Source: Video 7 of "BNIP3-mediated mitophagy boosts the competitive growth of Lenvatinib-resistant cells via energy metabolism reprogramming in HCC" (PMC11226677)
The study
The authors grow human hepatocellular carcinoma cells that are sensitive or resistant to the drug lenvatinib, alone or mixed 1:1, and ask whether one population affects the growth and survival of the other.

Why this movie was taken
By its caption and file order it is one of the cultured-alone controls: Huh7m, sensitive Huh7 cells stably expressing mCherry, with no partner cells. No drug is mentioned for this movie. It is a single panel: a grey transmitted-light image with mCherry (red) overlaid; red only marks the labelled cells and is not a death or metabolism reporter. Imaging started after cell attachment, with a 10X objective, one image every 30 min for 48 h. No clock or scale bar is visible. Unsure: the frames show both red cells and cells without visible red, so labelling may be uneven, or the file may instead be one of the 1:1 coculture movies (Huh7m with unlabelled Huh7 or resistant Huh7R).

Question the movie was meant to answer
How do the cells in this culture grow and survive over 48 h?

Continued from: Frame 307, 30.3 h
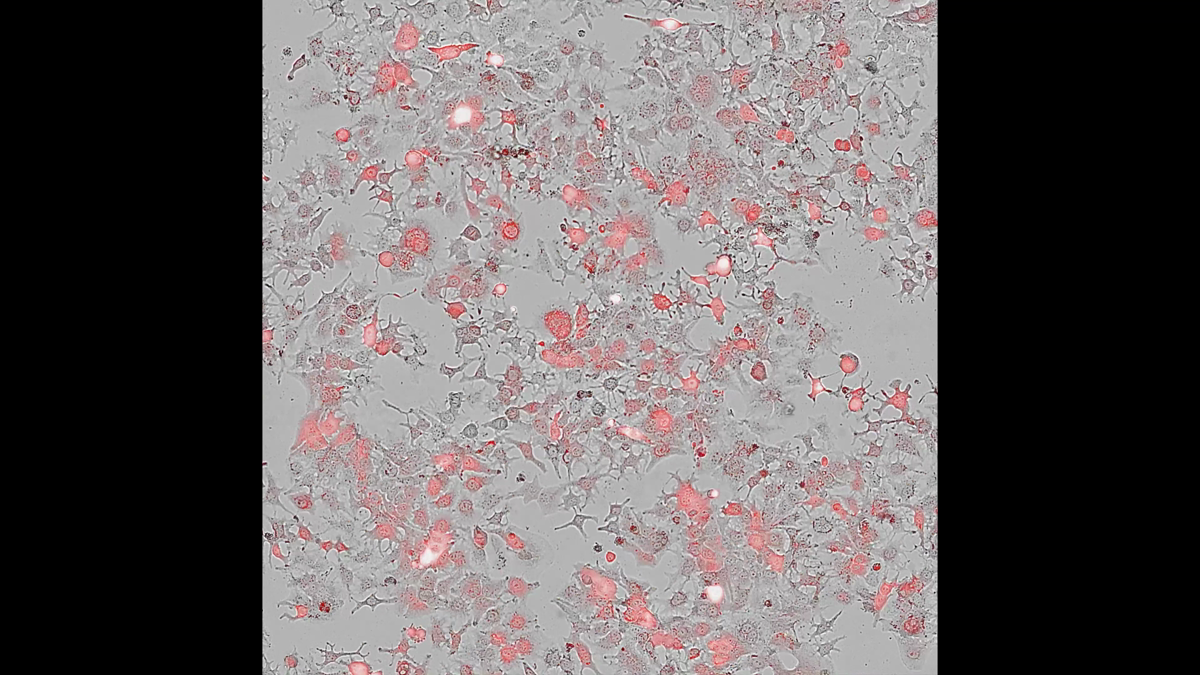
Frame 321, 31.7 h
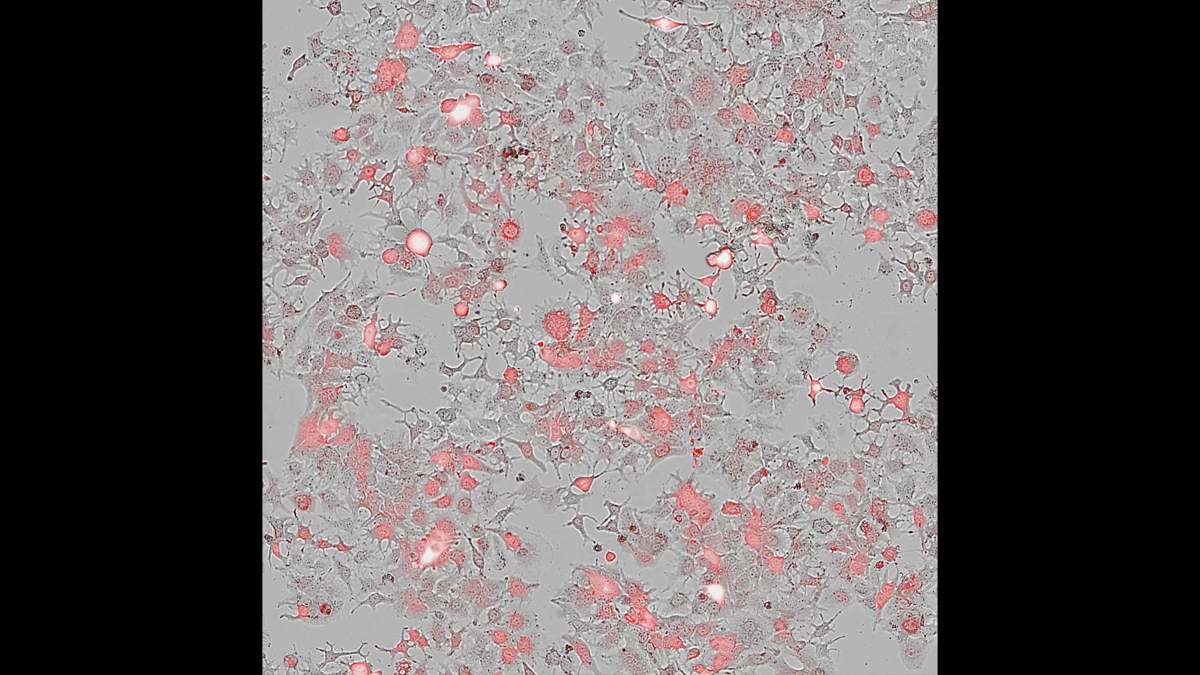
Another giant Huh7 cell rounds up, this time in the left-hand island. It is broad and mottled until 30.5 h, a thick teardrop by 30.8 h and a taut sphere by 31.5 h, with thin attachments still reaching the dish. Mitotic entry is likely, with cortical actomyosin tension rising as focal adhesions dissolve, but the earlier giant shows that rounding need not end in division. Its mCherry brightens as it thickens, so no new expression is needed.

Smaller cells round by 30.8 h: one just below this giant, and a spindle-shaped one right of centre. The touching pair in the upper right separates into flattened, angular cells by 31.7 h, supporting completed bipolar division. Around the very bright cell in the upper-left island, flat margins become rounded lobes by 31.5 h; blebbing, multipolar division or contracting neighbours could explain this.

The undivided central giant remains attached and single. Division continues, with little change in island cover.

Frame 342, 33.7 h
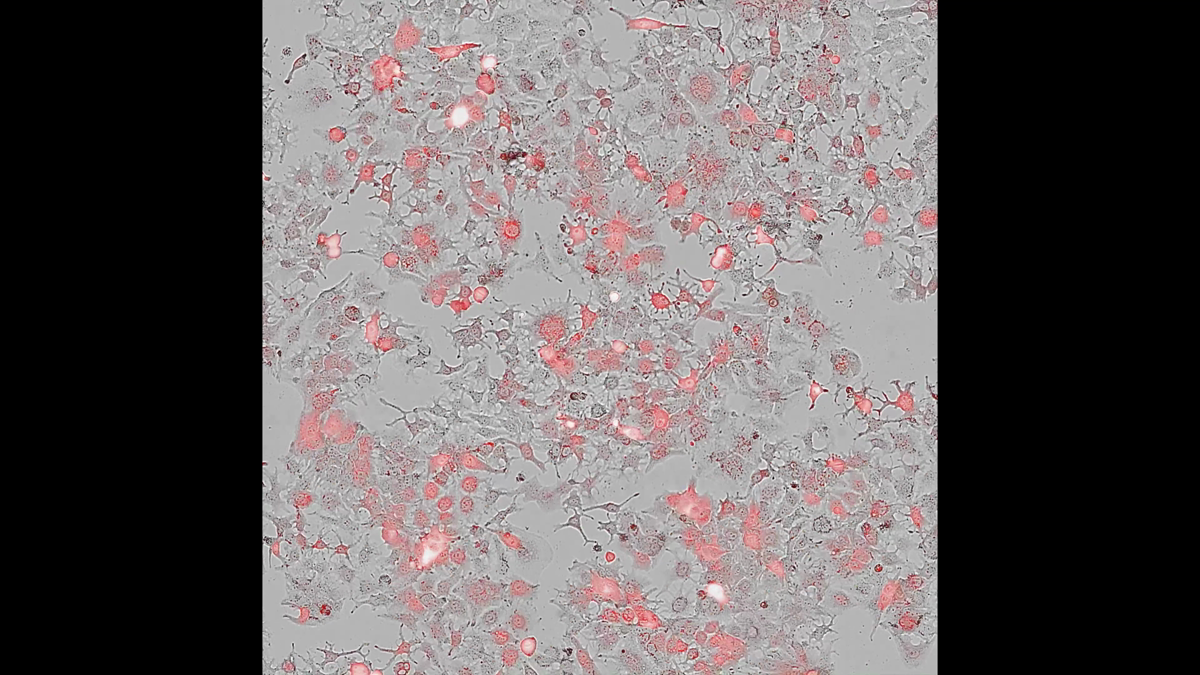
The giant Huh7 cell in the left-hand island ends its rounding quickly. It is a taut mCherry sphere at 32.1 h but flat by 32.4 h, about an hour after it became fully round, with lower, angular cell material in its place. Mitotic exit and renewed integrin adhesion fit, but I cannot count daughters securely, so failed cytokinesis remains possible. Just to its left, a flat cell becomes two touching bright lobes by 33.7 h, probably fresh bipolar cytokinesis.

A bright spread cell at the lower clearing contracts at 32.4 h, shows very bright lobes by 32.9 h, one of them set apart, and is starry and attached again by 33.5 h. Irregular division or reversible blebbing fits better than death. A large cell low in the right half of the field rounds by 32.4 h and is flat again by 33.5 h. Its mCherry stays dim even when round, so thickness cannot explain all the uneven labelling; low expression or an unlabelled population could.

The lobes around the very bright upper-left cell flatten by 32.4 h, arguing against lethal blebbing. Near the dark remnants there, a condensed mCherry body appears by 33.1 h, either a dying cell or settled debris. Island cover changes little.

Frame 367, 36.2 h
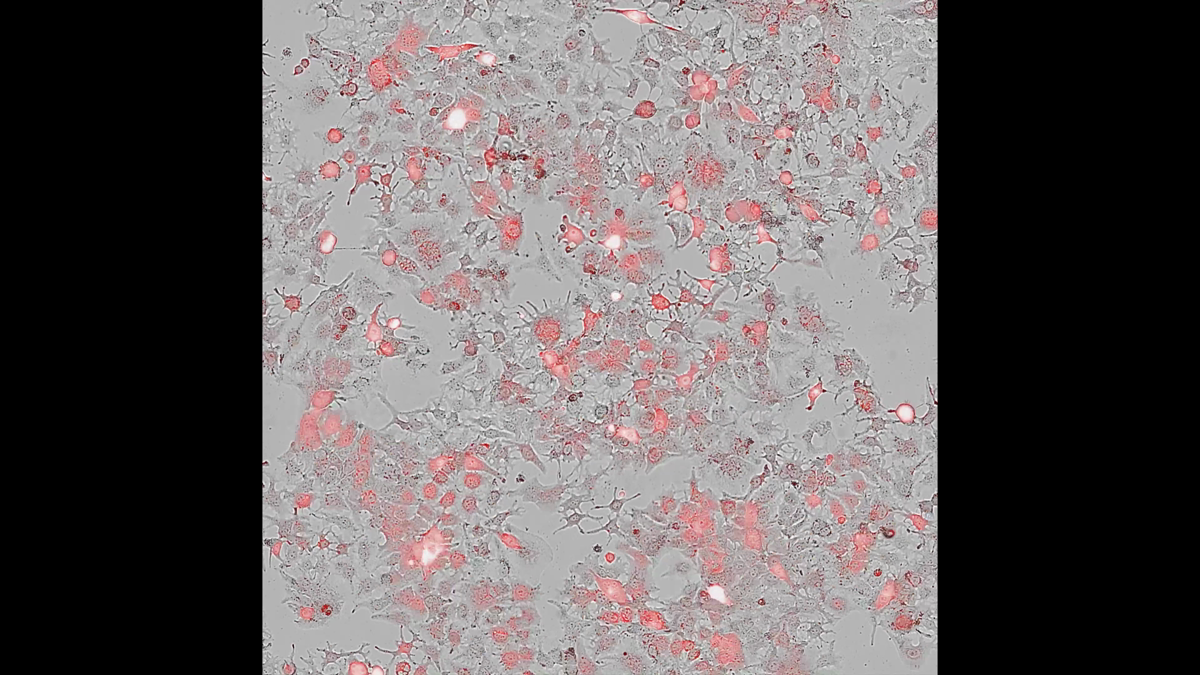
Another polyploid-looking Huh7 giant rounds and becomes multilobed, the clearest sign of multipolar mitosis since 10.6 h. In the upper-right island it is broad and mottled until 35.0 h, a taut sphere at 35.4 to 35.8 h, and a cluster of about four bulging lobes by 36.2 h. Several spindle poles probably place several furrows, but whether the lobes separate or fuse back is not yet known. Its quick exit contrasts with the central giant's long, undivided arrest.

The two-lobed cell left of the left-hand island stays a touching pair until 35.8 h, then looks like one oval by 36.2 h. My reading of fresh cytokinesis is therefore less secure: the furrow may have regressed, or two daughters may be pressed together.

A starry cell by the right-hand clearing pulls in its arms and becomes a bright sphere by 36.2 h, fitting mitotic entry. Dark remnants in the upper-left island spread into more fragments, extending scattered death, while island cover changes little.

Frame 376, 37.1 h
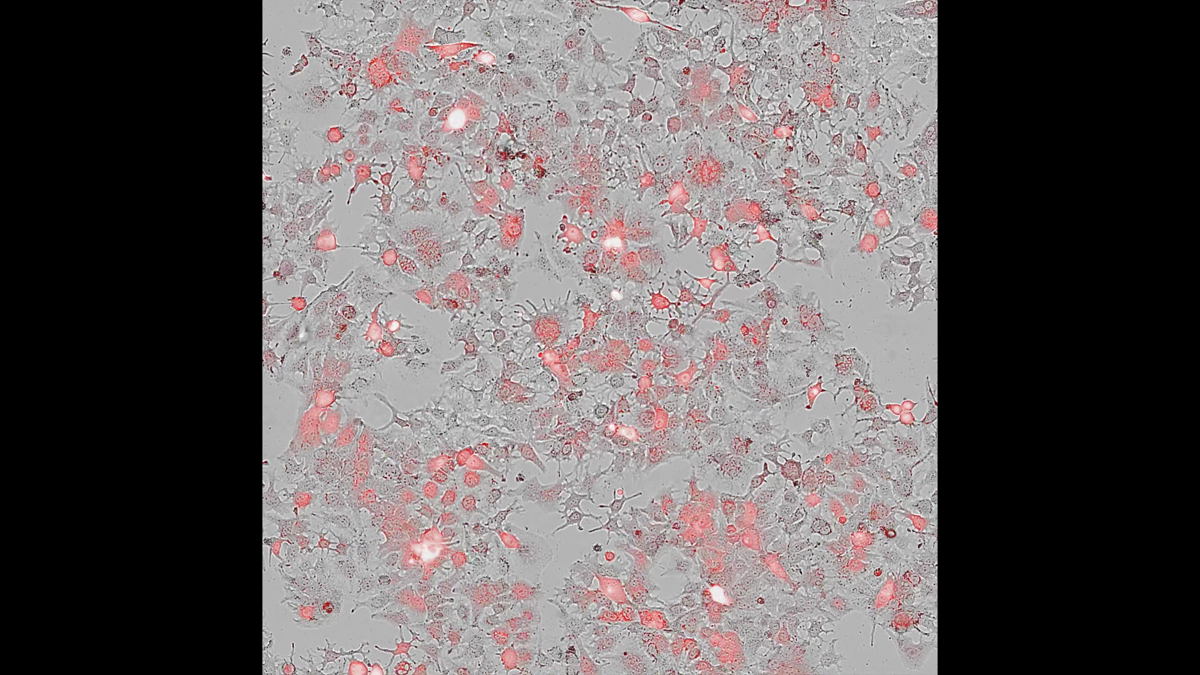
Two Huh7 cells probably attempt multipolar mitosis, with different outcomes so far. The starry cell by the right-hand clearing, a taut mCherry sphere until 36.6 h, becomes three touching lobes by 36.8 h, fitting a tripolar spindle that places several furrows at once. Any daughters would probably be aneuploid, but the lobes have not yet separated. The four-lobed giant in the upper-right island instead flattens by 36.8 h into one broad, diffuse mass. Furrow regression probably re-formed a single, possibly multinucleate cell, although overlapping flat daughters cannot be excluded without a membrane or DNA marker.

The formerly two-lobed cell left of the left-hand island spreads as one angular cell, weakening the case for completed cytokinesis. In the upper left, a sphere becomes two touching ones, fitting ordinary division.

One round cell left of the giant is replaced by a small dark body, suggesting death, though displacement is possible. Remnants in the upper-left island darken and lose mCherry, fitting continued breakdown. Island cover hardly changes.

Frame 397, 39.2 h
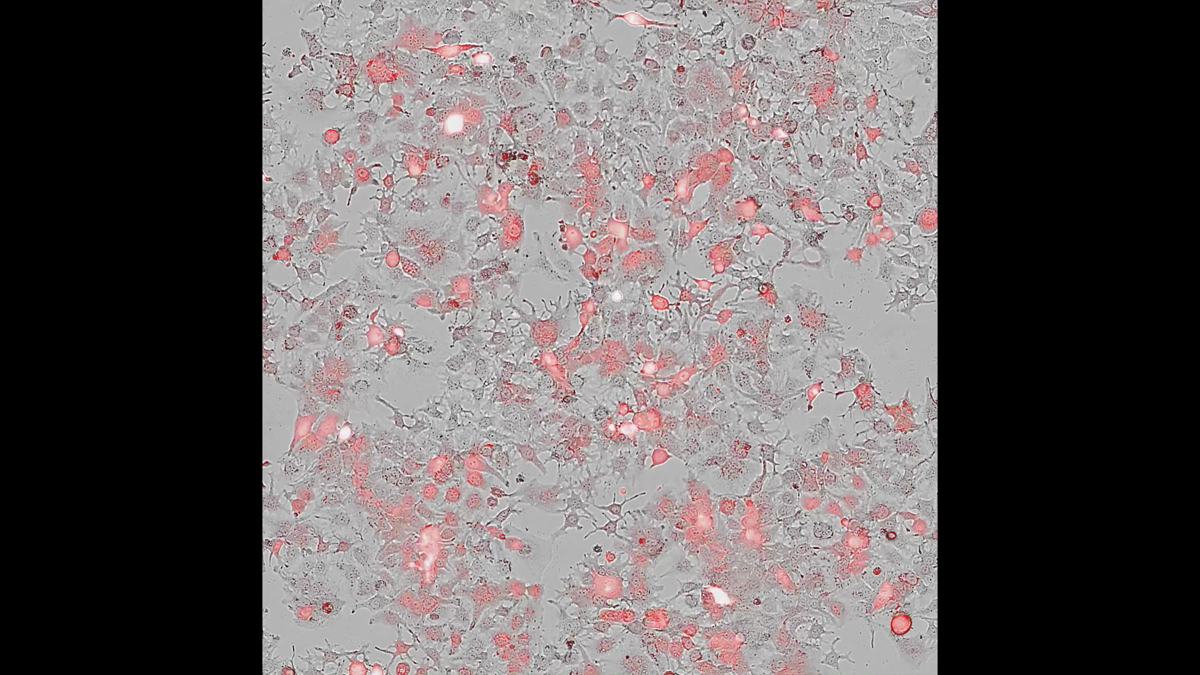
Another giant Huh7 cell passes through a short rounding and comes out irregularly lobed. In the upper-right island, just below the broad mass that flattened earlier, it contracts from a mottled sheet to a taut sphere by 37.8 h. By 38.8 h it is a chain of mCherry-positive lobes, which spread around a small gap by 39.2 h. Multipolar mitosis fits best, but whether the lobes are separate daughters is unclear. A cell near the lower-right edge becomes a large sphere by 38.2 h and stays round, probably entering mitosis.

The three lobes by the right-hand clearing are one star-shaped mass by 37.4 h, so at least some furrows probably regressed, though tightly joined daughters remain possible. Above that clearing, two neighbouring spheres give way to a cluster of smaller cells, fitting near-synchronous divisions.

The very bright central cell flattens by 37.4 h, so its brightness was largely thickness. Dark remnants remain localised; island cover barely changes.

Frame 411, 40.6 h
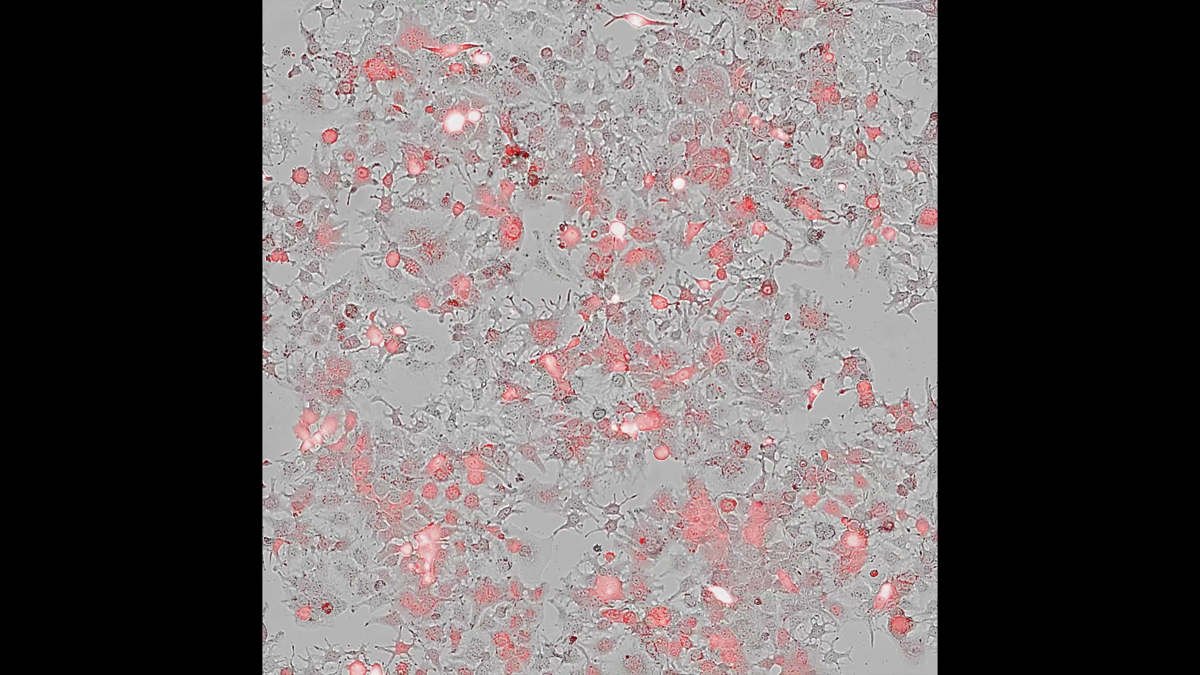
The Huh7 giant in the upper-right island now re-spreads, and more of its lobes look like separate cells. Its chain closes over the central gap by 39.7 h as a broad mottled sheet, with bright borders between a few flat parts by 40.4 h. Multipolar cytokinesis therefore looks more likely than fusion into one cell, although borders alone cannot prove it. A bright sphere beside the sheet from 39.7 h may be its pinched-off lower lobe, or a neighbour rounding up.

A flat mCherry cell in the upper centre becomes a taut sphere by 39.7 h and stays round, probably entering mitosis. At the left edge, bright spheres give way by 40.4 h to a petal-like cluster of lobes, fitting recent division. The large lower-right sphere re-attaches by 40.4 h as a single mottled cell about two hours after rounding, with no division visible.

The upper-left remnants regain compact mCherry, perhaps from a newly condensed cell. Death remains local, and island cover hardly changes.

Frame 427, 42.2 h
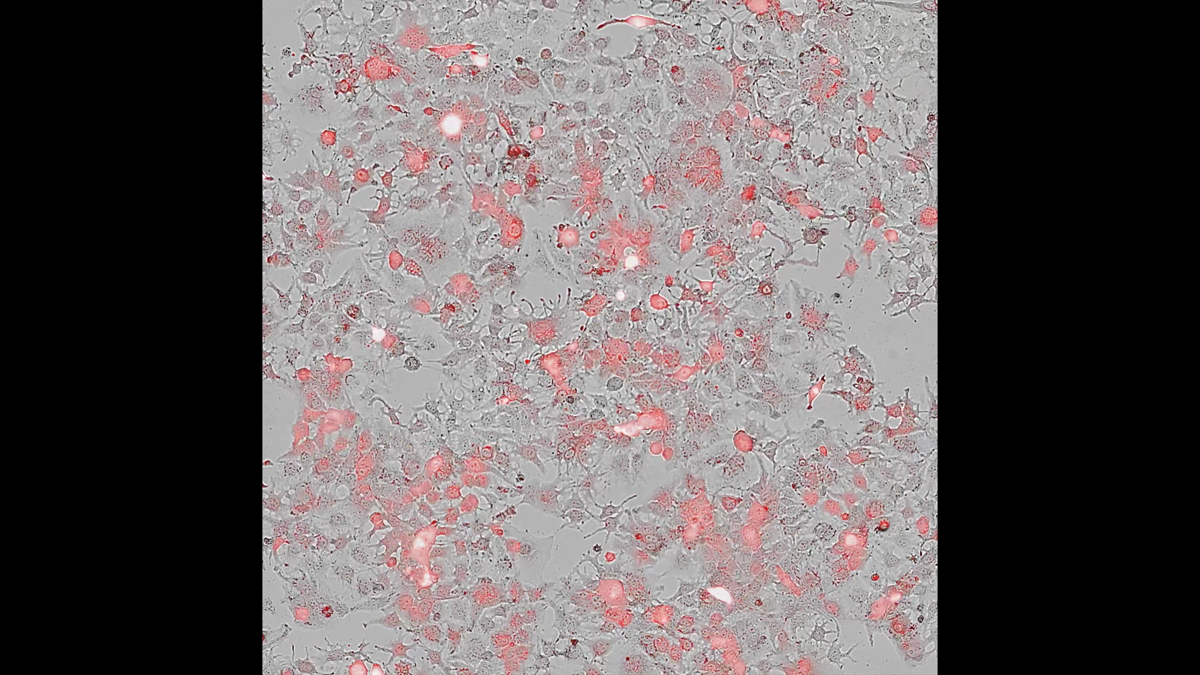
Ordinary bipolar division dominates here. In the upper centre, the sphere that had rounded up earlier becomes two touching mCherry spheres by 40.9 h and flattens by 41.4 h, so re-adhesion after cytokinesis can take about half an hour. Just below, a flat neighbour contracts into a bright cell by 41.7 h, probably entering mitosis. Below the island's centre, another sphere is replaced by a touching pair at 42.2 h, fitting fresh division.

The petal-like cluster at the left edge spreads into abutting polygons, supporting daughters rather than lethal blebbing. The bright sphere beside the upper-right giant vanishes between 41.1 and 41.4 h; it may have flattened into the sheet or detached.

Several grey spheres show almost no mCherry even when round. Thinness therefore cannot explain their lack of signal, leaving transgene silencing, an unlabelled population or, for some, dying cells that lost mCherry.

Dark remnants in the upper left persist locally, and island cover barely changes.

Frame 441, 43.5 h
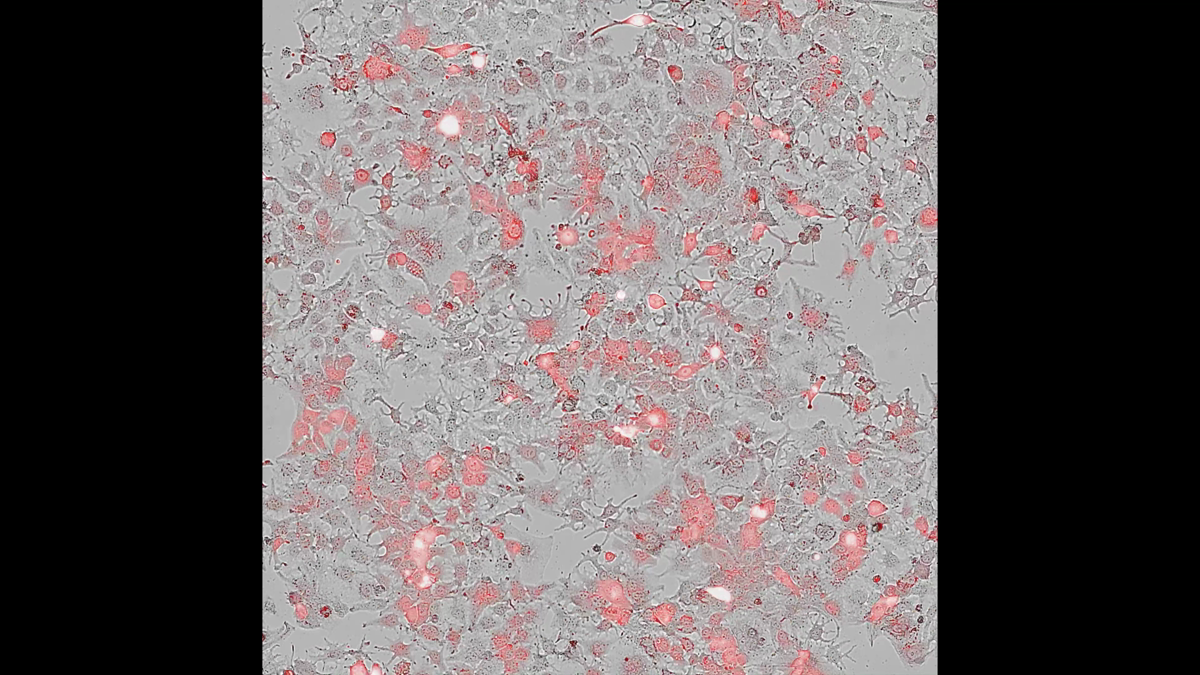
Huh7 divisions are moving quickly from rounding to re-spreading. In the central island, the very bright mCherry sphere breaks into two or three small lobes by 42.7 h, and these flatten into abutting cells by 43.3 h. This fits cytokinesis, possibly multipolar, followed by rapid integrin re-adhesion. A left-of-centre cell goes from spread to a taut sphere by 42.7 h, then to two lobes by 43.3 h, fitting bipolar division. The touching pair below the central island has flattened by 42.7 h, supporting its completed division, and the large sphere to its right gives way to lower, mottled cells.

New cells round up as these finish: one in the lower right by 42.7 h and one at the right end of the central island by 43.3 h, both probably entering mitosis.

A weakly labelled grey sphere by the right-hand clearing becomes a cluster of lobes, through either division or blebbing. Another, in the left clearing, vanishes by 42.7 h, probably detached. Upper-left remnants fragment further, while island cover barely changes.

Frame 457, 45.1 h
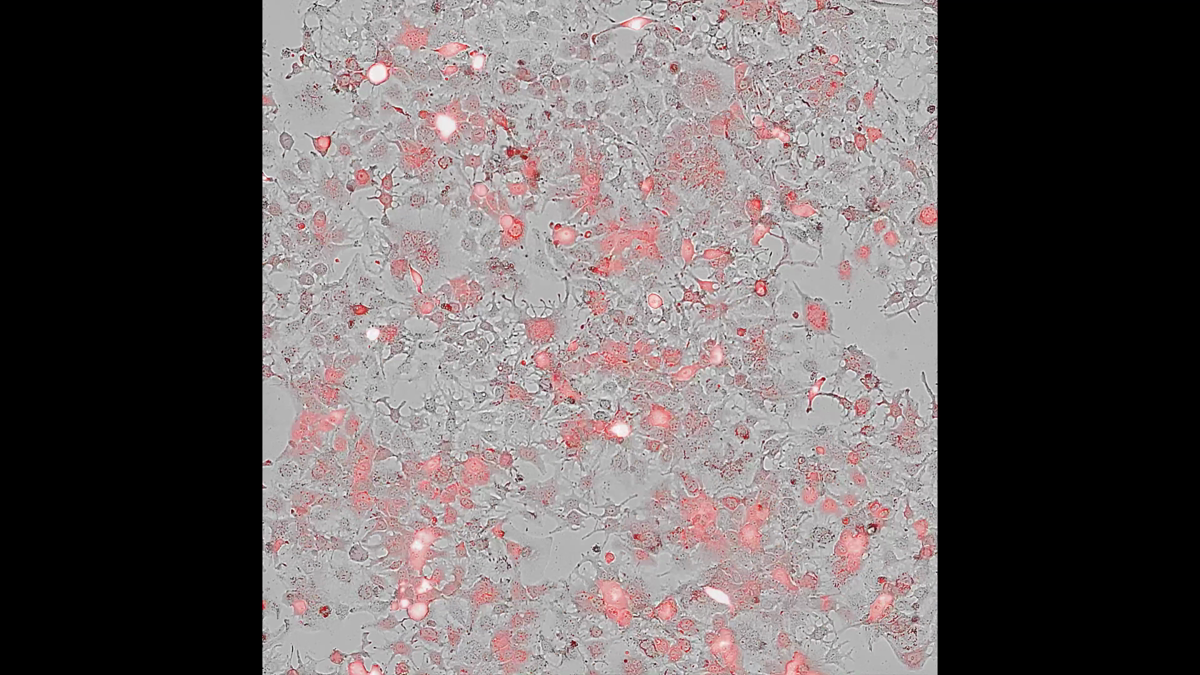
Huh7 cells still enter and leave mitosis late in the movie, and several finish within about an hour. The mCherry cell that rounded at the right end of the central island elongates into two lobes by 44.3 h and re-spreads by 44.6 h, fitting bipolar cytokinesis. The rounded lower-right cell flattens too, though I cannot count its daughters. Meanwhile a flat upper-left cell is drawn in by 44.3 h and a taut, bright sphere by 44.6 h, probably entering mitosis. In the lower left, several bright round bodies form beside a flat cluster, from rounding, multipolar division or blebbing.

The central-island cells that spread by 43.3 h stay flat, consistent with completed cytokinesis. A different, very bright elongated cell below them draws its lobes together into one compact body by 45.1 h, probably by renewed contraction or furrow regression. The upper-right giant spreads thinner and its internal borders fade, weakening the case for separate daughters.

Dark, loose bodies appear briefly in the left and central gaps and then vanish, probably shed or dying cells drifting past. Loss stays scattered, and island cover barely changes.

